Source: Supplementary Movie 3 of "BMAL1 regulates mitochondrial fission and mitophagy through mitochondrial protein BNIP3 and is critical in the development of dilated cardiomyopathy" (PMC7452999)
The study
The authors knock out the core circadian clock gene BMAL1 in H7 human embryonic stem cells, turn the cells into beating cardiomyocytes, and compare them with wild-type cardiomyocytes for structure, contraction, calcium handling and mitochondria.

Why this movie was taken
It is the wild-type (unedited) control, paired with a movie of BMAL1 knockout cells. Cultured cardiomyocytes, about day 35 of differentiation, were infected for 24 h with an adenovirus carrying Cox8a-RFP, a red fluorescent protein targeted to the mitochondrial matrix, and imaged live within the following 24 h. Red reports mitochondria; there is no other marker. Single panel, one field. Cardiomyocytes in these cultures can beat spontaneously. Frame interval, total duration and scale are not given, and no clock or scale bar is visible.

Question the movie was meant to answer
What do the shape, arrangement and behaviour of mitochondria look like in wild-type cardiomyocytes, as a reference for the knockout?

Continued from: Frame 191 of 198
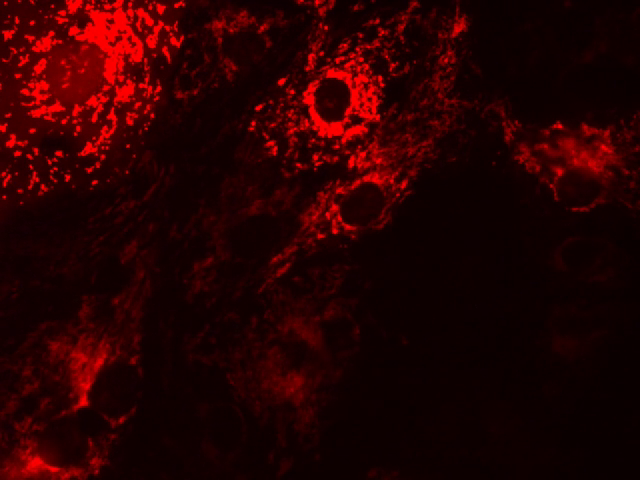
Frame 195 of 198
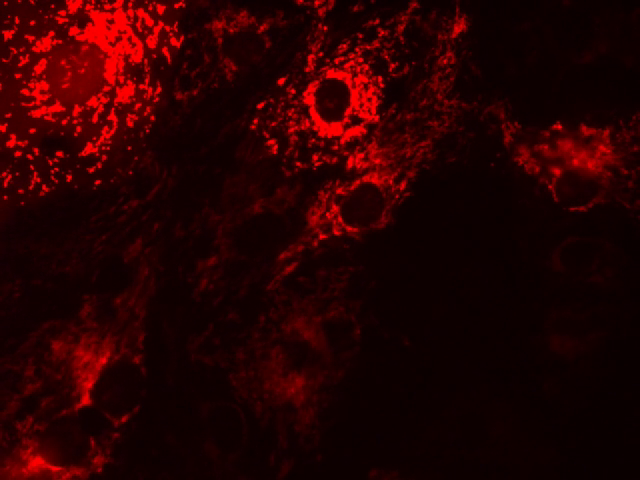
The streaked cardiomyocyte contracts again, well before the pull I expected near frame 214. By frame 192 the far end of its mitochondrial bundle has drawn most of the way in toward the nucleus, which barely moves, and by 195 it has drawn in slightly farther, close to the full shortening of earlier beats. The weakly labelled cell alongside moves with it. Cells farther out reach only about half of their path at 192 and catch up by 195, so they lag again. The collared and brightest cells hold nearly still. The rods remain distinct in the shortened cell, so the exposures probably caught it near its peak rather than in rapid motion. Release has not yet been seen.

This pull starts only about 23 frames after the fourth, roughly half the earlier spacing, so the cycle is not strictly regular as recorded. The cell may have fired a premature beat, for example from early calcium release or a neighbour's impulse. Sparse or uneven recording, which already lost an image during the fourth beat, could also have hidden intervening beats or distorted the interval.

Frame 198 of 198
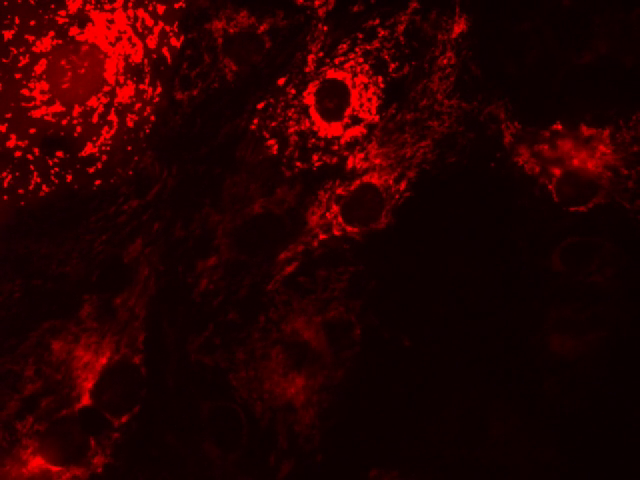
The streaked cardiomyocyte is still shortened when the movie ends. Its mitochondrial bundle stays drawn in toward the nucleus through frame 198, the faint cells alongside hold their shifted positions, and the collared and brightest cells do not move. Full shortening was reached only at frame 195, so this posture has lasted four frames, the same as the peaks of the first three beats and no longer than one repeated image. It gives no sign of sustained cross-bridge force or failed calcium removal. Because release is never seen, this is a probable contraction; the earlier reversals make a beat the likeliest reading.

For the wild-type reference, the movie shows short mitochondria, crowded around some nuclei and aligned in rows elsewhere, that travel with the contracting cells and return to the same layout. No fission, fusion or directed transport could be made out, but the recording probably lasts only seconds, so it says little about normal mitochondrial turnover.

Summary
In beating cardiomyocytes, calcium lets myosin pull on actin, while mitochondria supply much of the ATP for the motors and pumps. Here Cox8a-RFP shows only mitochondrial shape and position. One cell, with mitochondria in rows beside its nucleus, rests until frame 34. Its bundle is half drawn in at frame 35 and fully at 38, about a fifth of a nuclear width closer to the nucleus; it is partly released at 42 and back at rest by 46. Similar beats follow at frames 83–91 and 124–136. A fourth spans 169–180, its peak apparently lost to a repeated image. A fifth pull appears by 192, peaks at 195 and is unreleased at 198. The faint cell alongside moves nearly as far, distant cells move less and later, and cells on the opposite side move toward the streaked cell, suggesting a mechanically linked group. The collared and brightest cells stay nearly still, which excludes stage drift. Different phases caught in different beats, and slow fading of the label, rule out looped footage. Return to the same layout suggests that mitochondria ride reversibly with the contractile machinery, probably held among unlabelled myofibrils. Blurring during movement reflects motion, not fusion. No fission, fusion or directed transport was made out. Images are repeated for about four frames, so speed and rate cannot be measured.

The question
The movie answers partly. Shape and arrangement are readable in resting frames such as 71, 116 and 168: mostly short grains and rods, crowded around some nuclei and aligned in rows or threads elsewhere. Perinuclear crowding of small mitochondria is typical of immature stem-cell-derived cardiomyocytes (PMC7953594). No single pattern defines the culture, and the brightest cell's fragments may reflect heavy expression. Behaviour is clear only for passive movement with contraction (frames 35–46, 83–91 and 124–136). Fission, fusion and transport remain unanswered because the recording probably lasts only seconds; resting mitochondria look the same early and late. Without a scale, cardiac marker, genotype evidence in the frames or replicate fields, this is a limited reference and cannot by itself show any effect of BMAL1.

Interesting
1. The collared and brightest cells barely move while the streaked cell and its faint neighbours contract. Perinuclear or scattered mitochondria may accompany immaturity, quiescence or non-cardiac identity. Confidence is high for the stillness, low for the link. Test by staining the same cells for cardiac troponin T and alpha-actinin after calcium imaging, across many cells and viral doses.

2. Distant cells trail the bundle in every beat, both shortening and releasing late, and the pull is oblique to the streaks and converges from both sides. The group may be dragged by a contracting core through viscous contacts, or the outer cells may fire later. Confidence is high for the lag, low for the cause. Test with fast calcium imaging across the group, labelled sarcomeres and traction-force imaging, and by cutting contacts between neighbours.

3. The fifth pull starts about 23 frames after the fourth, against about 45 between earlier beats. It could be a premature beat, or a product of missed or repeated images. Confidence in altered rhythm is low. Test with fast, time-stamped calcium and voltage imaging, with and without pacing.

